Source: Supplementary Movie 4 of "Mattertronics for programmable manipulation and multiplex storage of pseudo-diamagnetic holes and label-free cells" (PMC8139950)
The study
The authors build chips with thin-film magnetic (permalloy, Ni80Fe20) patterns and test whether a rotating magnetic field can steer unlabelled cells and non-magnetic beads suspended in a water-based ferrofluid (iron oxide nanoparticles). The ferrofluid is more magnetic than the cells, so cells are pushed towards weak-field regions. Pattern parts are named after circuit elements: conductor (row of half-disks), eclipse diode (junction with a gap) and capacitor (compartment).

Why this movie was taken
It applies the design to living cells, human monocytic THP-1 cells without labels or fluorescent markers. It is a bright-field view of one chip area with a half-disk track, junctions and two square-shaped compartments; the small dots are anti-dots. Blue circles mark 8 µm cells and black circles 6.5 µm cells. The red curved arrow with H shows the clockwise rotating field. A label reads "0.2X slower"; no clock or scale bar is seen in the frames supplied, and frame interval is not stated. The movie opens with a title card.

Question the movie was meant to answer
How do unlabelled cells of two sizes move along this pattern as the field rotates, and where do they end up?

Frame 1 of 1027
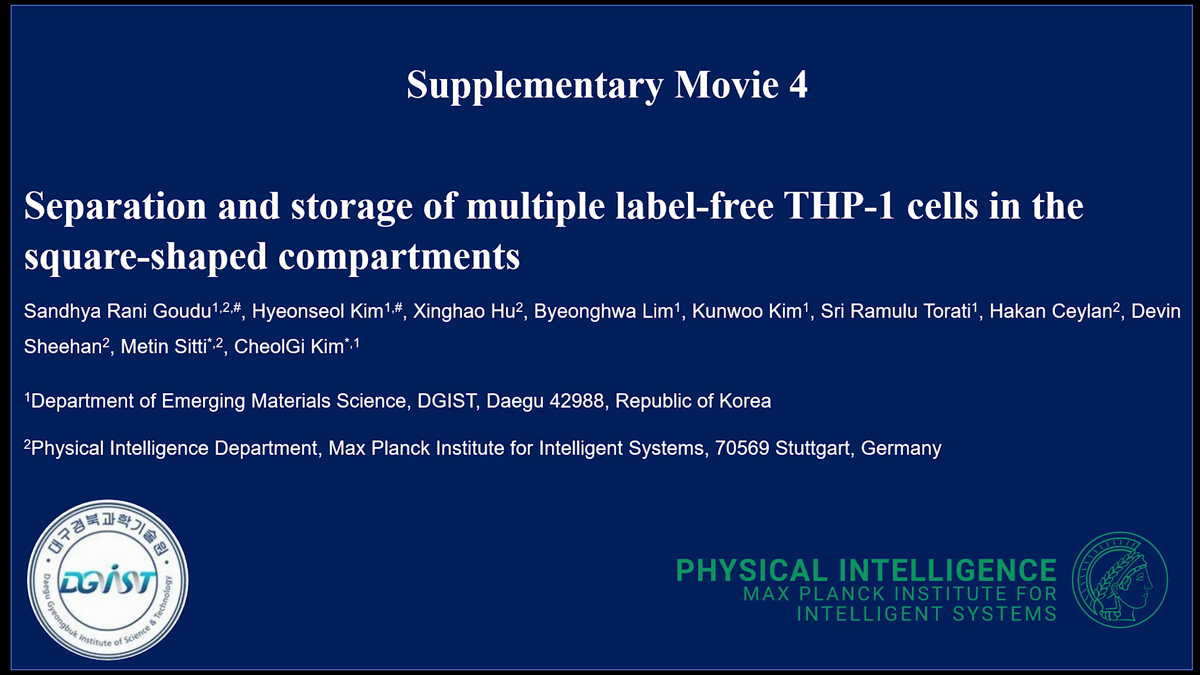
THP-1 cells are a human monocytic leukaemia line that grows in suspension as rounded, non-adherent cells, so with little grip on the chip they can be carried by outside forces. A cell is mostly water, protein and lipid and is barely magnetic. In ferrofluid it acts as a magnetic hole: the iron oxide particles around it are drawn to strong field and the cell is displaced towards weak field. The half-disks appear to be openings cut in a permalloy film, the negative design of the companion bead movies, in which a non-magnetic bead circles outside such an opening. Turning the applied field shifts the weak-field sites around these edges, and a cell that keeps up should step along the track. That transport would be passive and need no motor proteins, adhesion or crawling.

The experiment uses cell size as the handle. Magnetic force scales roughly with volume, so an 8 µm cell should feel nearly twice the push of a 6.5 µm cell, while viscous drag rises only with diameter. The larger cell also sits with its centre higher above the pattern, where gradients are weaker, so which size crosses a junction gap has to be seen.

No cells are visible yet, because this frame is the title card. Its wording, separation and storage in square compartments, is the authors' claim; starting positions, movement and cell condition cannot be judged from it.

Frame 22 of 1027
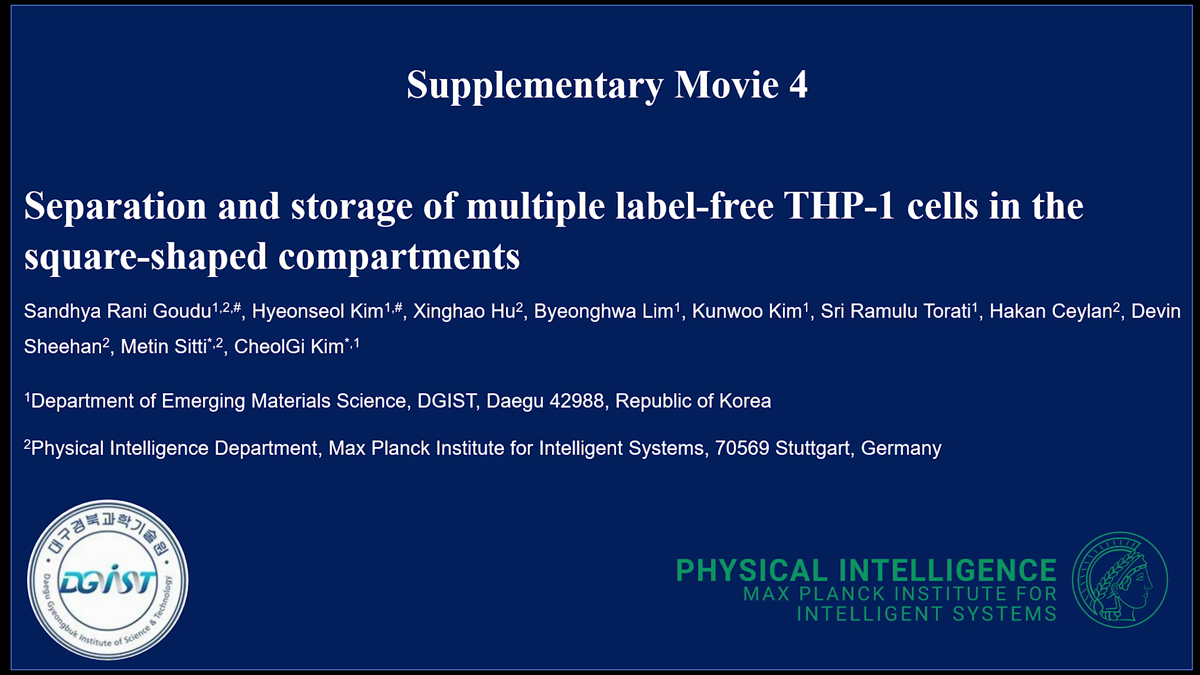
The THP-1 cells are still out of view: the title card is unchanged, so this interval carries no information about how cells of either size move, and the expectations set out earlier remain untested. The unchanged card also says nothing about whether the field is already turning or whether cells have already been loaded onto the track.

When the chip appears, the first thing to read is whether the cells are round and separate. A rounded, unattached monocyte should follow the moving weak-field sites freely, whereas one that had stuck to the surface or to a neighbour would lag or stay put for reasons unrelated to its size. THP-1 cells are normally non-adherent unless driven to differentiate towards macrophages, so sticking would probably be the exception here.

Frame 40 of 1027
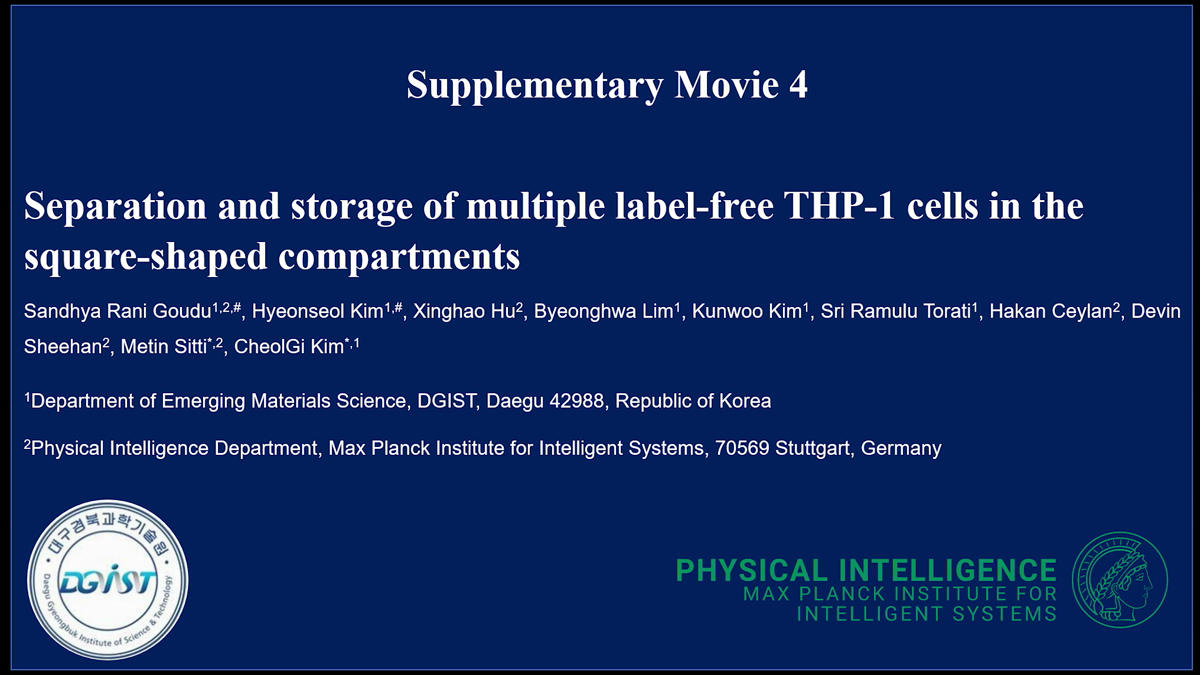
The THP-1 cells still cannot be seen, because the title card stays unchanged through this interval; nothing about their transport, sorting or condition can be read from it, and no earlier expectation is supported or weakened.

One point to carry forward is how to tell passive carriage from the cells' own movement once they appear. In other work, monocytes that crawl do so at roughly micrometres per minute, with a polarised shape and each cell choosing its own path. Cells driven by the rotating field should instead stay round and advance in steps tied to the field's turns, with cells of one size behaving alike at the same junction. Bulk flow of the ferrofluid would probably carry both sizes the same way, whether or not they were near the half-disks.

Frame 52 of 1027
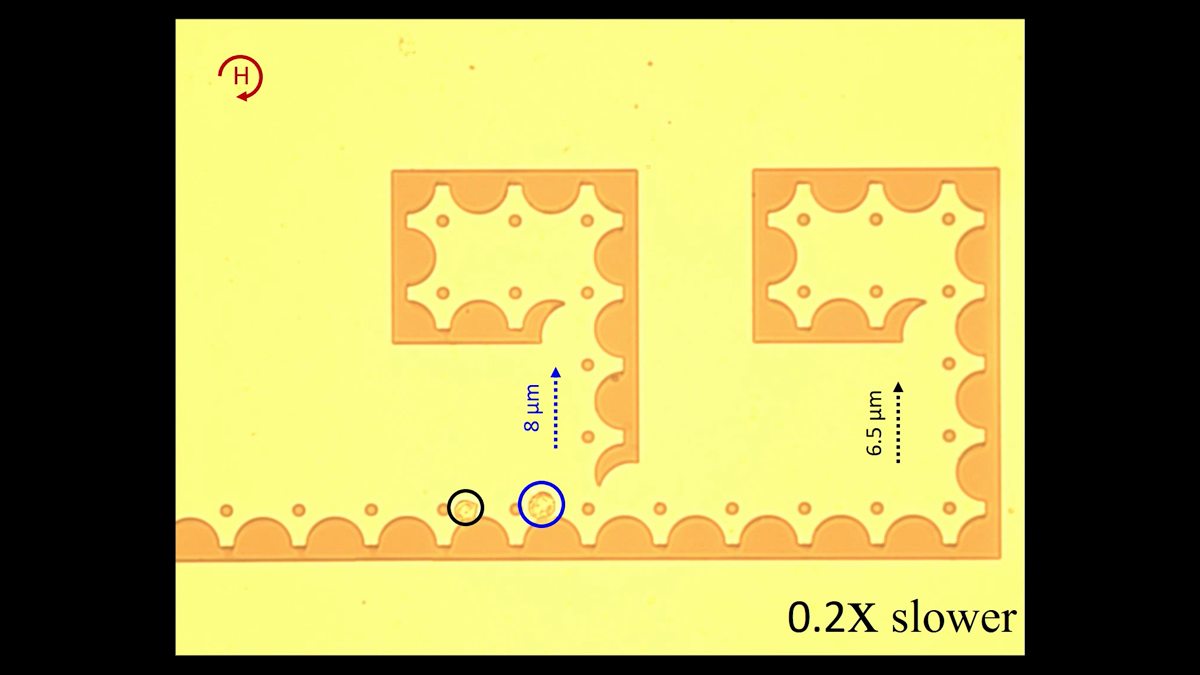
Two THP-1 cells are now in view on the half-disk track, separate and unspread. The larger is round; the smaller is rounded but carries a short point on its forward side, which could be a bleb, a protrusion or attached debris. Neither is flattened, the unattached state that should let them be carried passively. The 8 µm cell leads, near the crown of the last half-disk before the junction to the first compartment, and the 6.5 µm cell follows one half-disk behind. Both sit at nearly the same point on their half-disks, about one pattern period apart, as expected if each occupies an equivalent weak-field site under the same field direction. A single view cannot show whether they are being held or carried, or rule out chance placement.

Both compartments are empty. The arrows assign the larger cell to the near compartment and the smaller to the far one, but neither has been sorted yet. The leading cell will probably be tested first, at the gap between the track and the tip of the branch.

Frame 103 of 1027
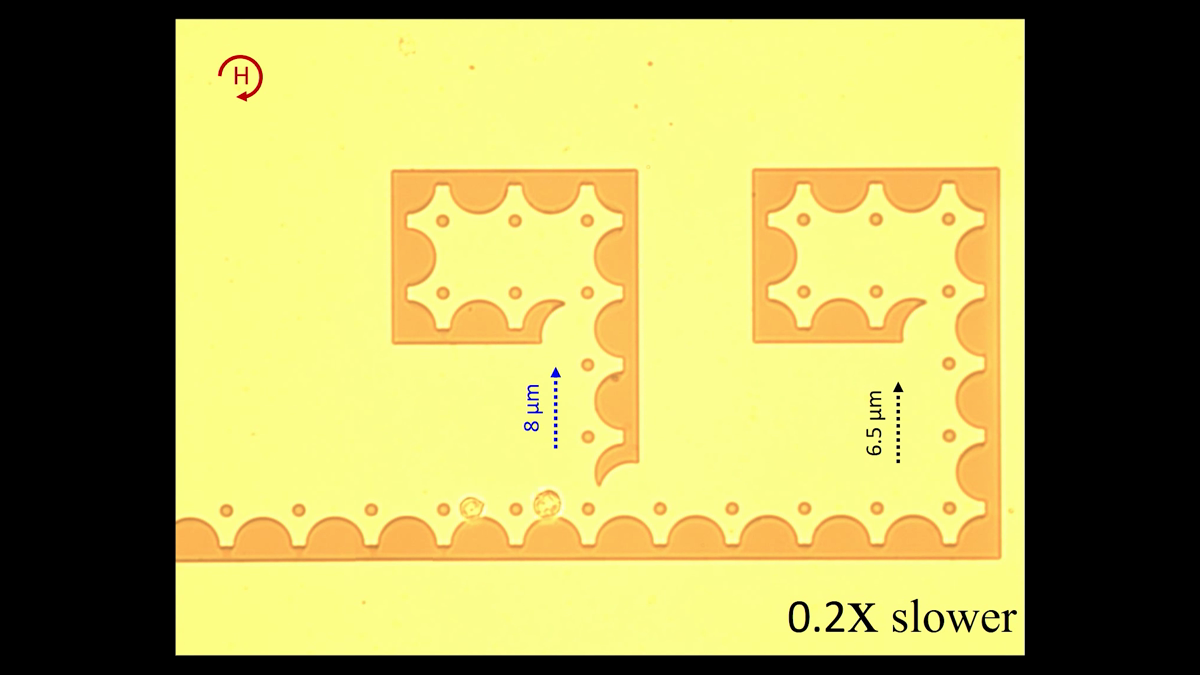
Both THP-1 cells have now moved forward together, each by about a twelfth of a pattern period, while the half-disks stay fixed, so the shift is not stage drift. They do not creep across the whole interval: both stand completely still while circled, almost certainly a playback pause, and the displacement comes only in its last few frames. Each remains just short of the crown of its own half-disk. The weak-field sites are probably sliding along the edges of the half-disks as the field turns, carrying both cells in phase. Matched displacement argues against independent crawling, but ferrofluid flow would also move both equally; only a step round the curved edge and into the next gap would favour magnetic carriage.

Size has made no difference yet, as expected before the junction if both cells keep pace with the field.

The smaller cell's point still faces forward, but the few frames of real movement are too short to tell whether the cell turns as it travels.

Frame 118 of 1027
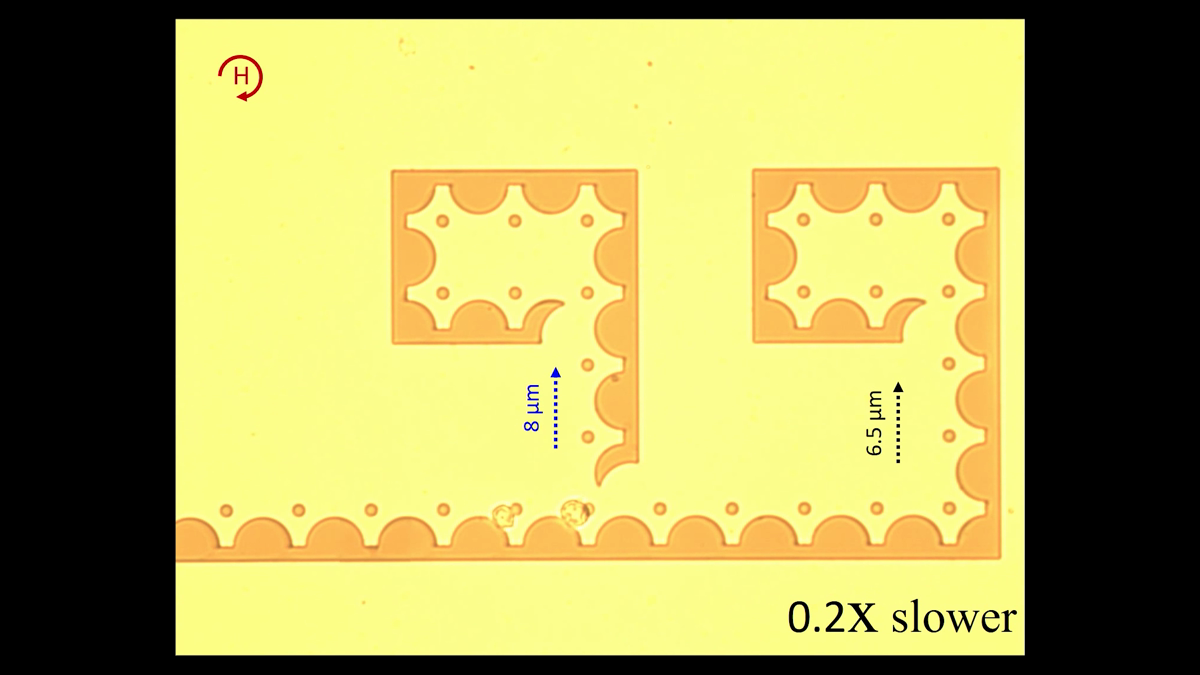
Both THP-1 cells are now being carried round their half-disks and down into the gaps beyond. Each has passed its crown, moving forward by a third to two-fifths of a pattern period while sinking towards the track, and both have reached the anti-dot at the mouth of the next gap. Two separated cells following the same curved edge in step is what sliding weak-field sites should produce. Uniform ferrofluid flow would have carried them straight on, so magnetic carriage is now the better explanation.

The smaller cell also turns clockwise as it goes: its point swings from facing forward to facing down towards the track. It could be rolling round the edge or be turned by the field.

The smaller cell has gained slightly on the larger, perhaps because the larger body follows a wider arc; this is not yet sorting. The 8 µm cell lies just before and below the branch tip, still on the track side of the junction. Neither cell has spread or flattened, so passive transport remains the likeliest reading.

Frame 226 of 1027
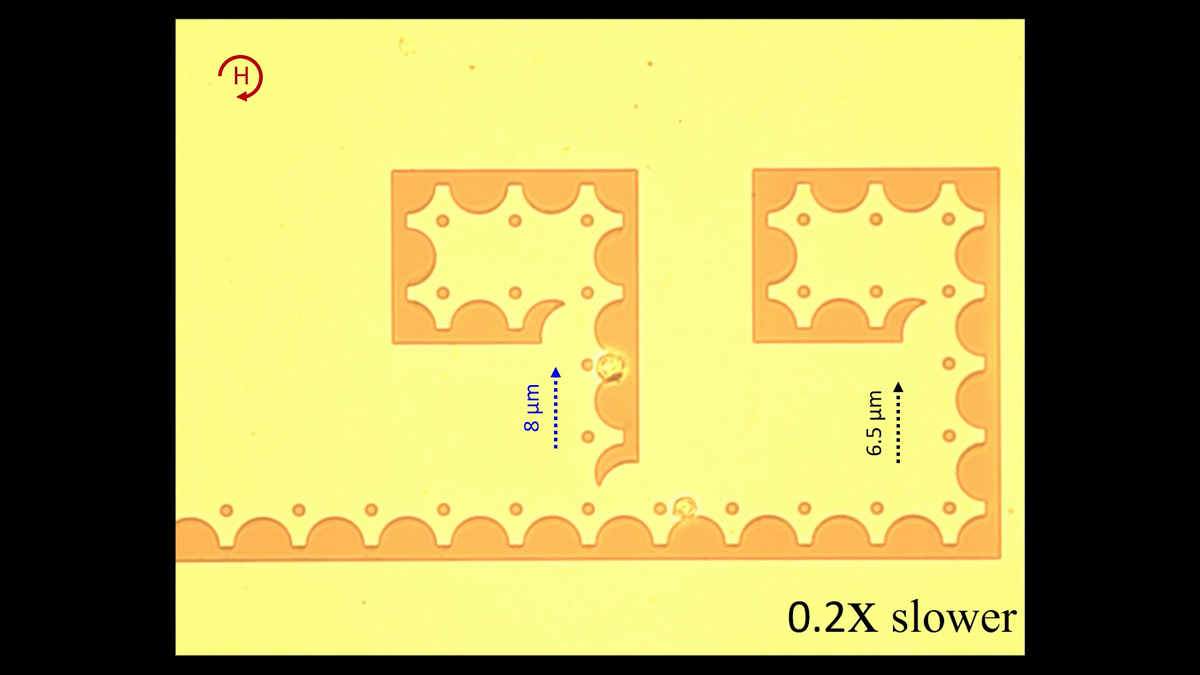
The two THP-1 cells have now been separated by size, and the crossing is visible. The 8 µm cell sinks into the gap before the branch tip, climbs to the crown of the half-disk beneath it, then leaves that crown backwards, against the direction of travel, and slips round the tip's point onto the branch. It now sits in the branch's second gap. The 6.5 µm cell reaches the same gap and crown one step later, passes under the tip and stays on the track, about one half-disk further on. At the crown the larger body probably overlaps the tip's weak-field site, while the smaller stays tighter to the track's own.

Each step of one period takes about 41 frames, swinging clockwise round a half-disk, as the field does. On perpendicular rows the cells are half a step apart: the larger crosses its crown while the smaller is deep in a gap. Simultaneous travel in perpendicular directions argues against bulk flow. The smaller cell's point keeps turning clockwise, a half turn per step, so it faces forward at one crown and backward at the next. Both cells remain unspread. Storage is untested, and this is one cell per size.

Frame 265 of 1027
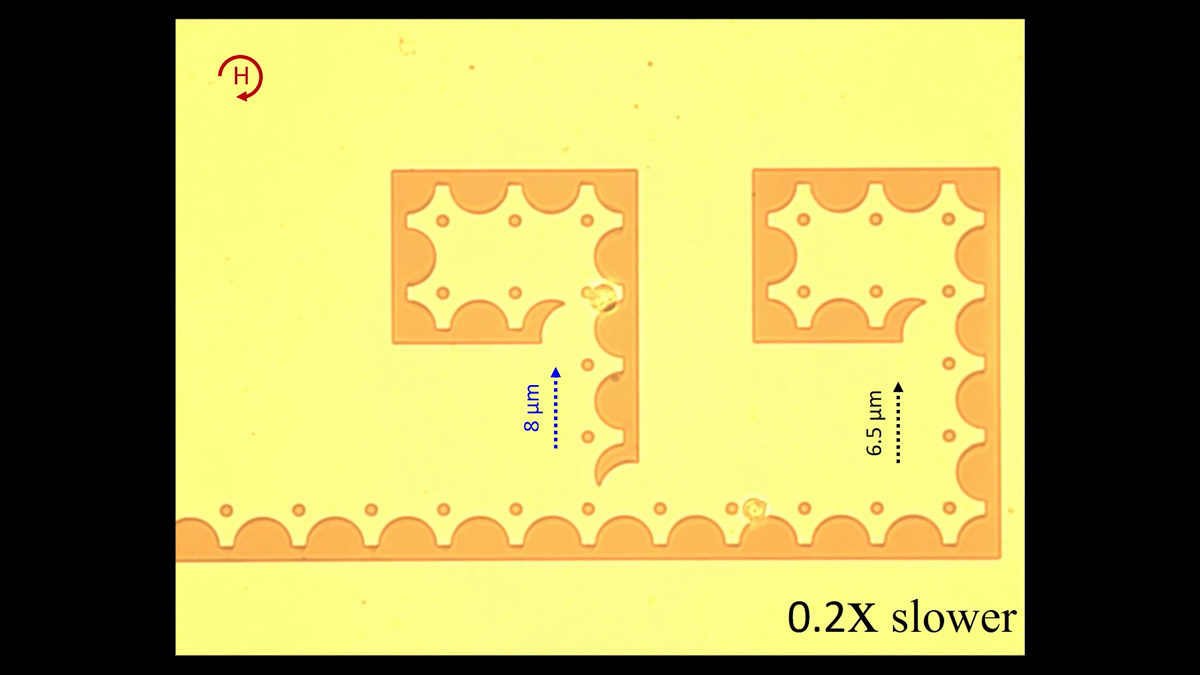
The 8 µm THP-1 cell has been delivered to the doorway of the near compartment, while the 6.5 µm cell is carried on along the track towards the far one. Each advances about one pattern period, so the size-sorted paths are holding and both cells still keep pace with the field. The larger cell climbs out of its gap, pauses near the last half-disk's crown opposite the pointed entrance tip, then slips towards the corner gap just inside. The pause probably reflects a slowly moving weak-field site, perhaps with some competition from the tip, but the cell stays with the half-disk row.

The smaller cell goes over its crown first and sinks into the gap while the larger pauses. The two are half a step out of phase. A field pattern that depends on the field's axis and not its sign would give this on perpendicular rows, with each step then taking half a field turn; the field angle is not shown, so that is inference. Both cells remain unspread. Storage will be shown only if the larger cell keeps circulating inside without leaving past the tip.

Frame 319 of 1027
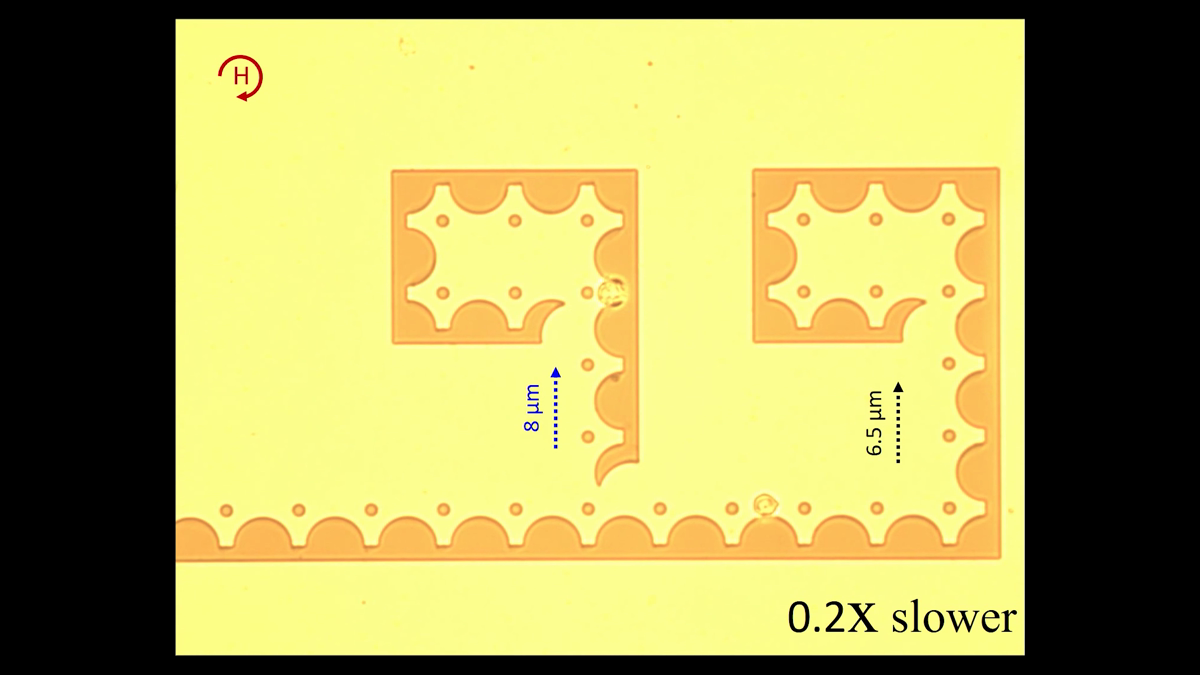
The 8 µm THP-1 cell is settling into the corner gap just inside the near compartment, moving a little closer to the wall, while the 6.5 µm cell climbs about a sixth of a pattern period onto the crown of its half-disk. The larger cell's weak-field site has probably reached the deepest part of its gap, while the smaller cell's site is still sliding along the edge, which continues the half-step offset between the perpendicular rows.

The "Stored" label is the authors' verdict. Both cells stand still together while circled, so playback was probably paused for annotation, and that stillness is not evidence of trapping. The larger cell has entered but has not yet been tested by further steps.

Both cells remain unspread. The smaller cell's point swings from up and forward to straight forward as it reaches the crown. It faced backward at the previous crown, so the cell has turned half round during the step and is not simply translating. Such turning suits a passively driven cell, although a bleb, protrusion or attached debris cannot be told apart.

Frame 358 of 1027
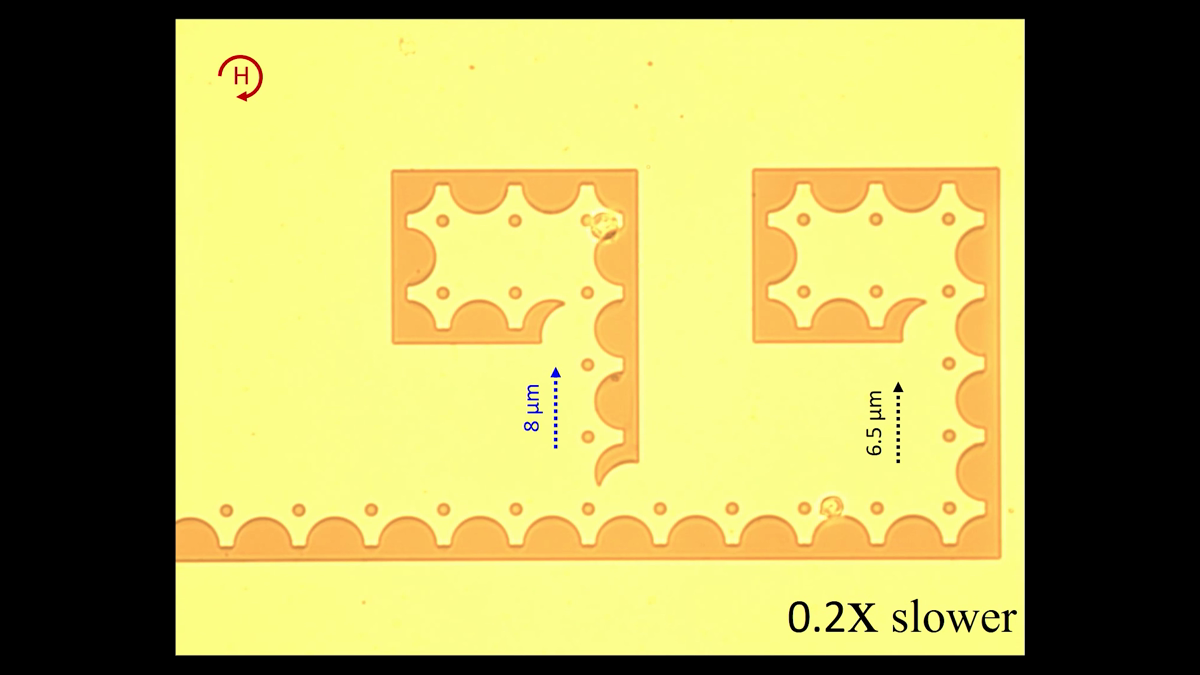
The 8 µm THP-1 cell is now being carried deeper into the near compartment instead of remaining in its doorway gap. It slides out of the gap, swings round the inward-facing crown of the next half-disk and arrives near the anti-dot at the inner corner, almost one pattern period on. Its weak-field site probably moves along the half-disk edge as the field turns, so "stored" seems to mean kept circulating, not immobilised. The cell has moved away from the entrance, but retention is still unproven until it circles back to the tip from inside.

The 6.5 µm cell also advances nearly one period along the track: it drops off its crown, lingers deep in the gap while the larger cell rounds its crown, then climbs towards the next crown, its point turning clockwise from forward to backward on the way. Similar distances, with the same half-step offset, suggest that both cells still follow the field despite their size difference. Neither visibly spreads or sticks, and the smaller keeps turning even while it dwells, so the deep-gap dwell is probably magnetic, not adhesive.

